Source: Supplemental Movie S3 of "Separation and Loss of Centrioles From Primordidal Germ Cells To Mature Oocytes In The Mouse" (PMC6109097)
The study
Mature mammalian eggs lack centrioles. The authors use fluorescently tagged centrin-2 (CETN2), a centriole protein, to follow centrioles in mouse female germ cells from fetal stages to mature oocytes, in fixed and living cells.

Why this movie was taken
It is part of the live imaging done to check that CETN2 foci seen in oocytes are not a fixation artefact. One oocyte overexpressing mCherry-Plk4 and GFP-CETN2 is filmed by spinning-disk confocal during meiosis I spindle assembly, beginning at nuclear envelope breakdown. mCherry-Plk4 (magenta) marks the pericentriolar material (PCM), which organizes microtubules. CETN2 is grey, apparently in inverted contrast (signal dark). Black arrows point to CETN2 foci. The left panel appears to be the overlay and the right panel CETN2 alone. No drug treatment is mentioned. Frames are 1 h apart (6 frames); no clock or scale bar is visible. Whether each tag comes from a transgene or injected cRNA is not stated for this movie.

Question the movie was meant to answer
Where are the CETN2 foci relative to the PCM during this period, and does that relationship stay the same or change?

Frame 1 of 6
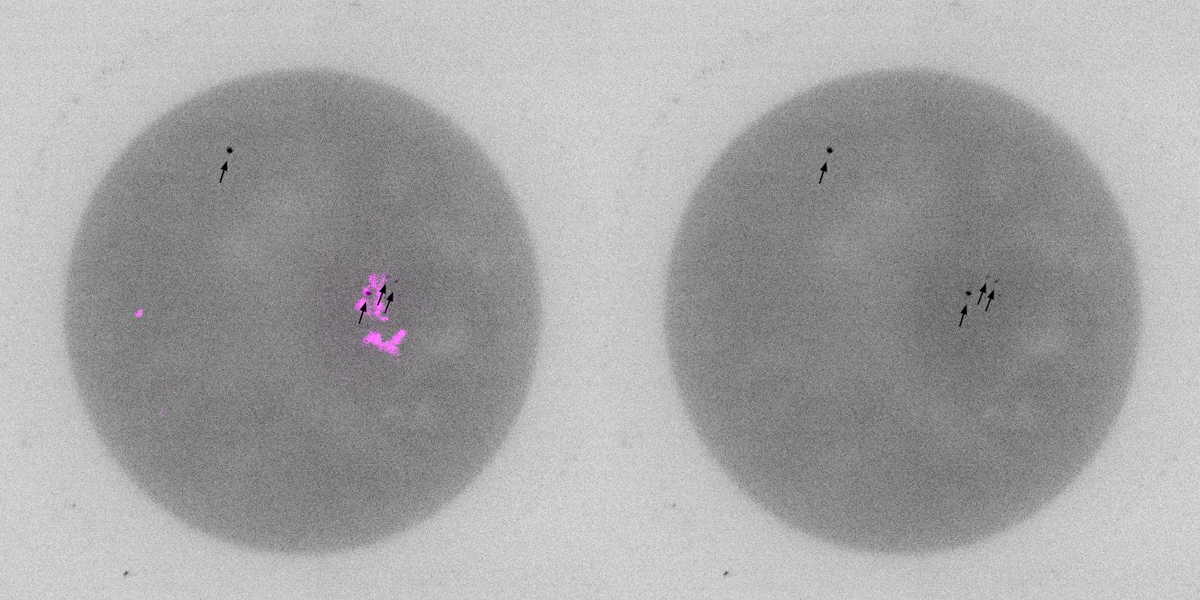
This is a fully grown mouse oocyte at nuclear envelope breakdown, about to build its meiosis I spindle without a conventional pair of centrosomes. In other mouse oocytes, acentriolar microtubule-organizing centres do that job: dynein stretches their PCM along the nuclear envelope, KIF11 fragments it further after breakdown, and the pieces are shared between two spindle poles (PMC4501430). Centrin-2 normally sits inside centrioles, so a CETN2 focus could be a centriole remnant, although a focus alone cannot show that a centriole is intact. Overexpressed Plk4, the kinase that starts centriole duplication, could influence what forms, and during oocyte growth it makes the PCM fragment early (PMC6168266). The movie asks whether these foci stay with the PCM as it reorganizes.

Here the mCherry-Plk4-marked PCM is concentrated in two ragged, neighbouring masses off the cell centre, as expected of PCM being remodelled around the former nucleus, with one small piece clearly visible far away in the cytoplasm. CETN2 is already split between two settings: one strong focus and two faint ones lie in or just beside one PCM mass, while the strongest focus sits alone toward the cortex with no detectable PCM. CETN2 can therefore form a focus without visible PCM at this stage. Diffuse CETN2 is also slightly enriched in a broad zone around the PCM masses, probably the former nuclear region. No spindle can be judged, because microtubules and chromosomes are unlabelled.

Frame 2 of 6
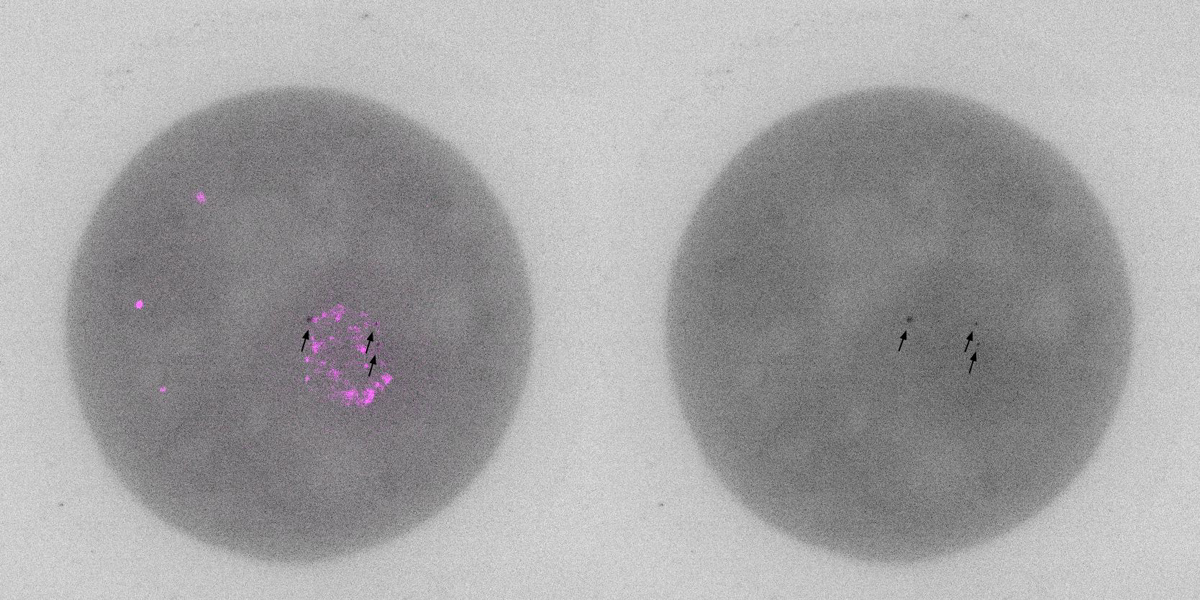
The oocyte has broken its PCM into many small microtubule-organizing centres and spread them around the former nuclear region, an early step in building an acentriolar spindle. The two mCherry-Plk4 masses have become some two dozen fragments in a rough ring, with no loss of total PCM signal, so existing material was probably redistributed. In other mouse oocytes, KIF11 drives this fragmentation after breakdown (PMC4501430), and the pieces then lie dispersed around a ball of microtubules (PMC5797964). Such a ball, with the chromosomes, probably fills this ring.

The three marked CETN2 foci lie on the outer part of this array: one against PCM on one side, blurred and weaker than the earlier strong foci, and two faint ones touching small fragments on the other. If these are the three foci formerly at a single PCM mass, they were carried apart as it fragmented. The PCM-free focus near the cortex is no longer visible; it may have moved inward, left the imaged volume or dispersed, and a one-hour gap cannot distinguish these. Three PCM pieces now sit in the outer cytoplasm without detectable CETN2, so PCM does not require a visible CETN2 focus.

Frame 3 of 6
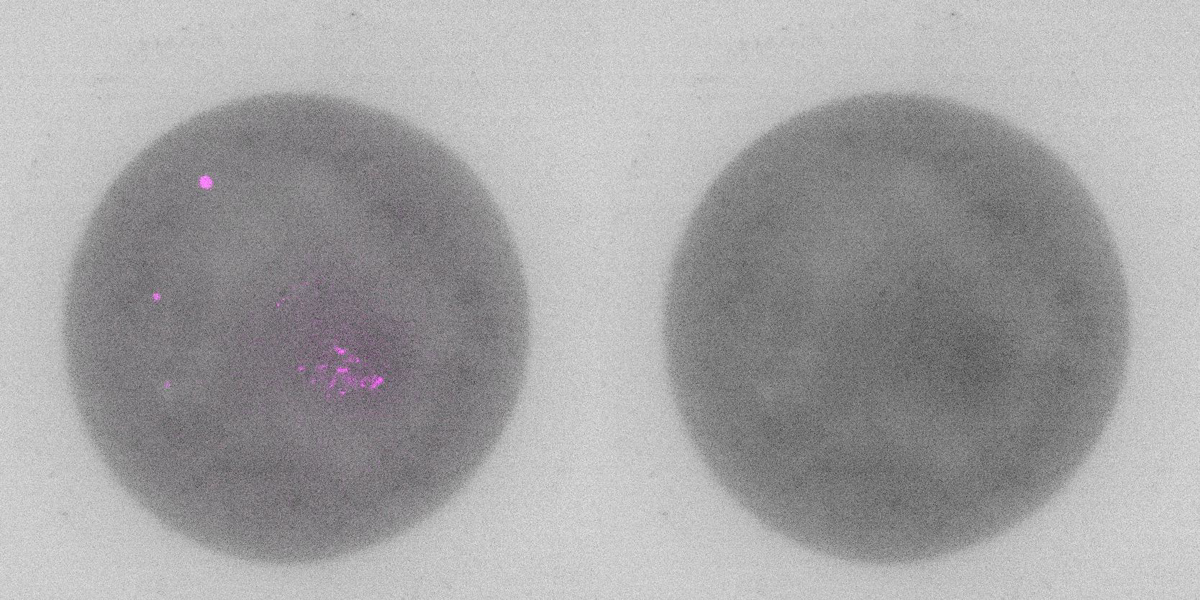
The oocyte now shows only about half of the PCM signal it had an hour earlier, so part of the microtubule-organizing array has probably left the imaged volume. About a dozen mCherry-Plk4-marked fragments remain on one side of the former nuclear region, with a few faint specks on the opposite side. They could also be gathering on one side as the spindle takes shape, but gathering alone would not be expected to lower the total signal. Diffuse Plk4 and CETN2 are enriched across a region wider than the visible fragments, which suggests that the spindle area is larger than the PCM in view. CETN2 was enriched there from breakdown onward, while the Plk4 signal has become stronger, although blur from out-of-focus PCM could add to it. Organelles gathered outside the spindle, as seen in other mouse oocytes (PMC6959240), may leave more room for soluble protein inside it.

No CETN2 focus is now detectable, even beside the remaining PCM. The foci may have left the imaged volume along with the missing PCM, or dispersed. The three outer PCM pieces persist without CETN2. Two lie slightly farther inward than before, as if being drawn toward the spindle, and the one nearest the cortex looks larger and rounder, so it may be gathering PCM or simply be in better focus.

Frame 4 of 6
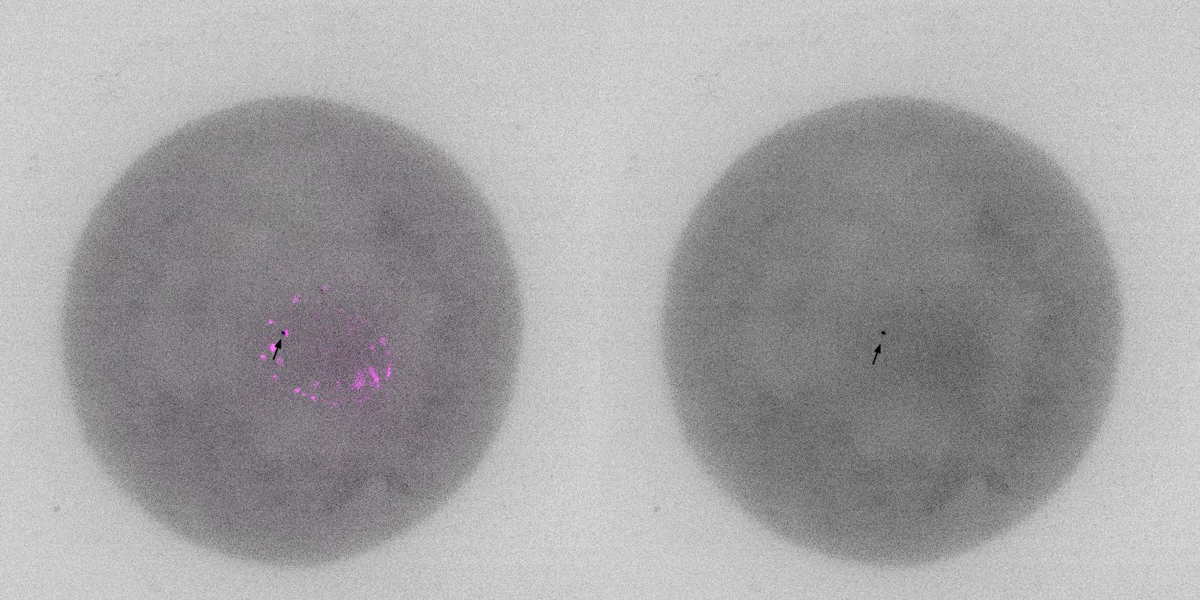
The oocyte has arranged its microtubule-organizing centres all around a probable microtubule ball or early spindle. About twenty mCherry-Plk4 fragments form a ring roughly one and a half times as wide as at 1 h, rounded along one side, larger and elongated on the other, with small pieces between. In other mouse oocytes the PCM first surrounds a ball of microtubules, which becomes bipolar about 4 h after breakdown, and only then are the fragments sorted to the poles (PMC5797964). The uneven ring fits that transition, but does not show that sorting has begun. Diffuse Plk4 and CETN2 remain enriched in the middle, where the unlabelled microtubules and chromosomes probably lie.

A strong CETN2 focus is back, touching a small PCM fragment on the rounded side, and an unmarked second focus, as faint as the weakest marked at breakdown, lies against another fragment. Their return along with PCM favours foci that had left the imaged volume, although new assembly cannot be excluded. Most PCM fragments still lack CETN2. The three outer PCM pieces are gone from view, either out of the volume or drawn inward; in other mouse oocytes, cytoplasmic organizing centres join the spindle (PMC4501430).

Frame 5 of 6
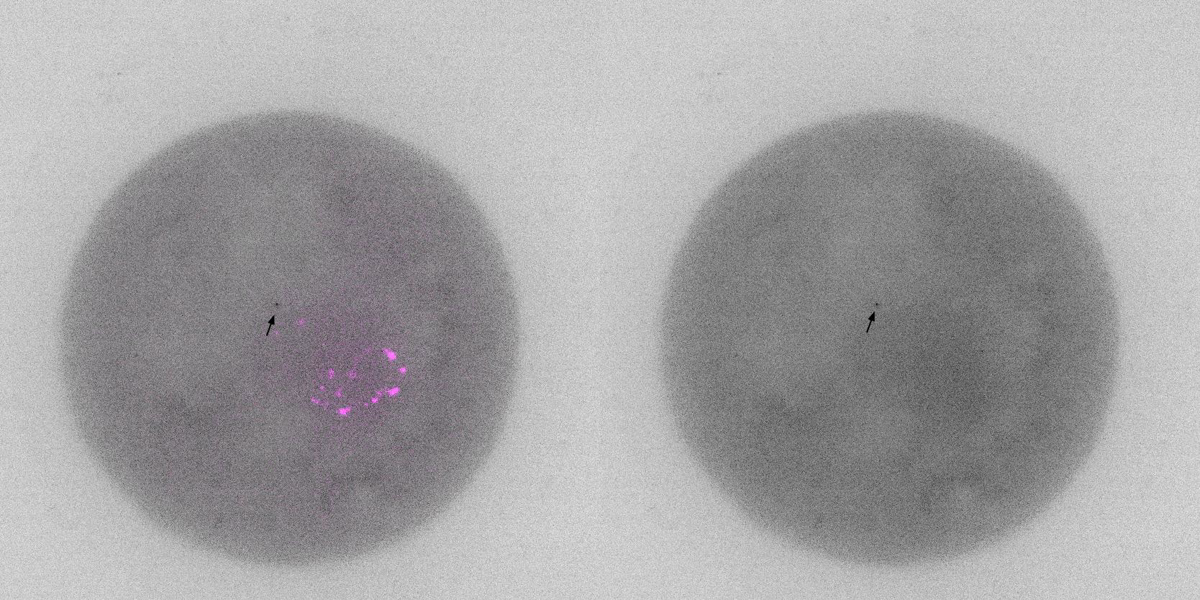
The oocyte is probably consolidating its microtubule-organizing centres as the spindle matures. The mCherry-Plk4-marked PCM now forms fewer, brighter and mostly larger clumps, with little change in total signal, arranged in a compact ring with small pieces inside, while most fragments from the side that carried CETN2 are gone from view. In other mouse oocytes, PCM fragments cluster at poles that are often broad and barrel-shaped (PMC5797964), so this may be one pole seen obliquely, with the other outside the volume. Diffuse Plk4 and CETN2 remain enriched from the ring toward the opposite side, where the rest of the spindle may lie.

The marked CETN2 focus has about half its earlier strength and no longer touches visible PCM. The nearest PCM is a faint speck about one-seventeenth of the oocyte's diameter away, and the focus lies at the far edge of the enriched region. If it is the same focus, it may have separated from its fragment, or the fragment may have dimmed or left the imaged volume along with the others on that side. The focus may have weakened through CETN2 loss, bleaching or a focus shift. A speck beside one large clump is too close to noise to call.

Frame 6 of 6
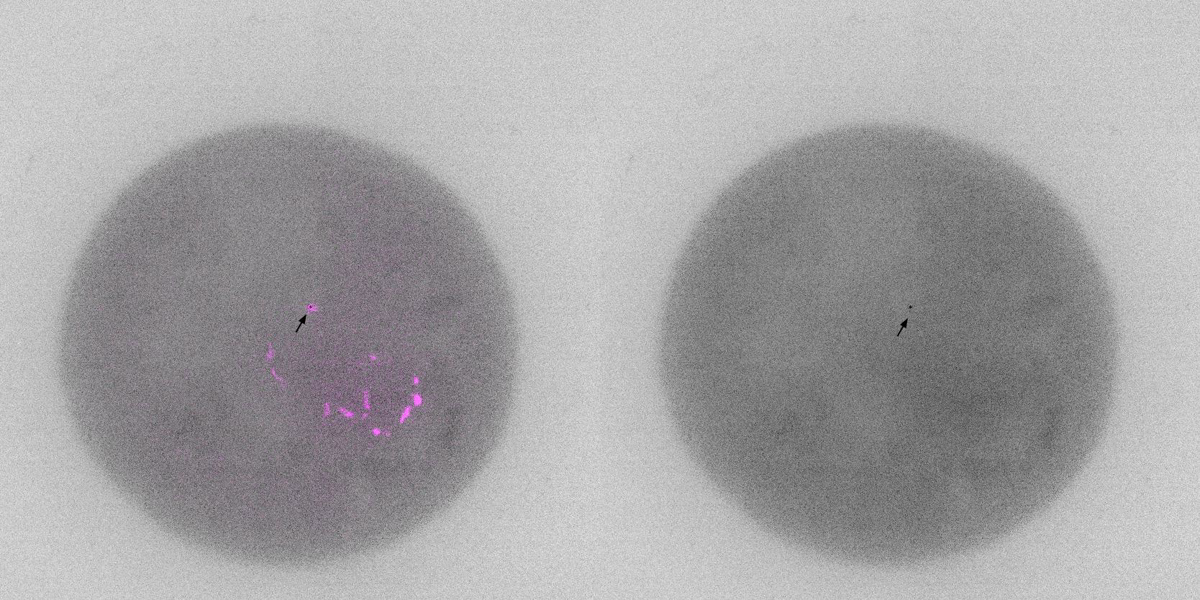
The oocyte again shows microtubule-organizing centres on both sides of its probable spindle, roughly five hours after nuclear envelope breakdown, and the authors describe this movie as ending at spindle bipolarization. Large mCherry-Plk4 clumps persist on one side, some now elongated, while thin strands and one compact fragment have reappeared opposite. The strands may be PCM drawn along microtubules or the outline of a broad pole. Neither side has become one compact pole. That fits control oocytes in other work, whose PCM is still scattered along the bipolar spindle at 4.5 h and whose poles begin to focus by 6.5 h (PMC5797964).

The CETN2 focus is somewhat stronger than an hour earlier, though still weaker than at 3 h, and lies within that compact fragment, at the outer edge of the array. Its PCM may have come back into view, or the focus may have rejoined a fragment after a brief separation; it is also possible that this is a different focus. CETN2 thus ends with PCM, but at just one fragment among many. The other early foci may have merged, dispersed or left view, and hourly frames cannot establish continuous association.

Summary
A mouse oocyte builds its meiosis I spindle without a conventional pair of centrosomes. It breaks up its PCM into many microtubule-organizing centres and then, as known from other work, motors and microtubules sort these toward two broad poles.

At nuclear envelope breakdown (0 h), this oocyte held most of its mCherry-Plk4-marked PCM in two ragged masses. By 1 h it had dispersed them into a ring of some two dozen fragments without losing total PCM signal, the clearest change in the movie. At 2 h only about half of that signal was in view. By 3 h a wider ring surrounded a probable microtubule ball or early spindle. Larger clumps dominated one side at 4 h, and both sides were visible again at 5 h, still without compact poles. This fits other control oocytes, which become bipolar at about 4 h and begin to focus their poles by 6.5 h (PMC5797964), and the authors' statement that the movie ends at bipolarization. Plk4 overexpression during oocyte growth fragments PCM early and speeds bipolarization (PMC6168266), so timing here may not be normal.

CETN2 formed four marked foci at 0 h and three at 1 h, none was detectable at 2 h, and one was marked from 3 to 5 h, with a second, faint and unmarked, at 3 h. Unlabelled microtubules and chromosomes, and PCM leaving and re-entering view, leave spindle orientation uncertain.

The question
Partly answered. CETN2 foci mostly lie in or beside PCM, but the relationship is neither exclusive nor demonstrably constant. At 0 h three foci accompany one PCM mass while the strongest sits alone toward the cortex. At 1 h three foci touch the dispersed PCM. Two foci touch PCM fragments at 3 h, the one marked at 4 h appears separate, and the one marked at 5 h lies in a fragment. Most PCM fragments never show CETN2. The second oocyte, in Movie S2, behaves alike: its foci mostly follow the PCM ring, but one lies clear of visible PCM in the last frame. The absence of foci at 2 h and the apparent separation at 4 h could reflect limited imaging depth or faint PCM. In Movie S2, PCM and CETN2 also vanish and return between hourly frames, and a focus stays visible while PCM is almost undetectable. These data cannot distinguish stable attachment from detachment and recapture.

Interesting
1. The marked CETN2 focus accompanies the side with less visible PCM at 3 and 5 h. CETN2-bearing fragments may be poor at gathering PCM, or simply fall on one side by chance. Confidence is very low, because the foci in Movie S2 sit along the PCM-rich part of the ring. Complete z-stacks of many oocytes, with tubulin and pericentrin labelled, would test this.

2. Small PCM pieces lie far out in the cytoplasm from 0 to 2 h, without detectable CETN2, and are absent from view afterwards. Two of the three lie slightly farther inward at 2 h than at 1 h. In Movie S1 similar outer pieces approach the spindle region over about 4 h, which favours cytoplasmic microtubule-organizing centres being drawn in. Overexpressed Plk4 from injected cRNA can also form many tiny foci (PMC6168266). Their presence is clear, their fate here is not. Tracking every few minutes, dynein inhibition and endogenous PCM staining would help.

3. Diffuse CETN2 is enriched in the probable spindle region from 0 h onward, by a similar amount throughout, while diffuse Plk4 enrichment there grows over the first 2 to 3 h. CETN2 enrichment therefore begins around breakdown, before a mature spindle could explain it. Organelles kept outside the former nuclear region may leave more room for soluble protein, or local components may bind it; blur from PCM could add to the Plk4 signal. The enrichment is convincing, its cause a guess. Inert fluorescent protein as a control, and nocodazole, would help separate these.

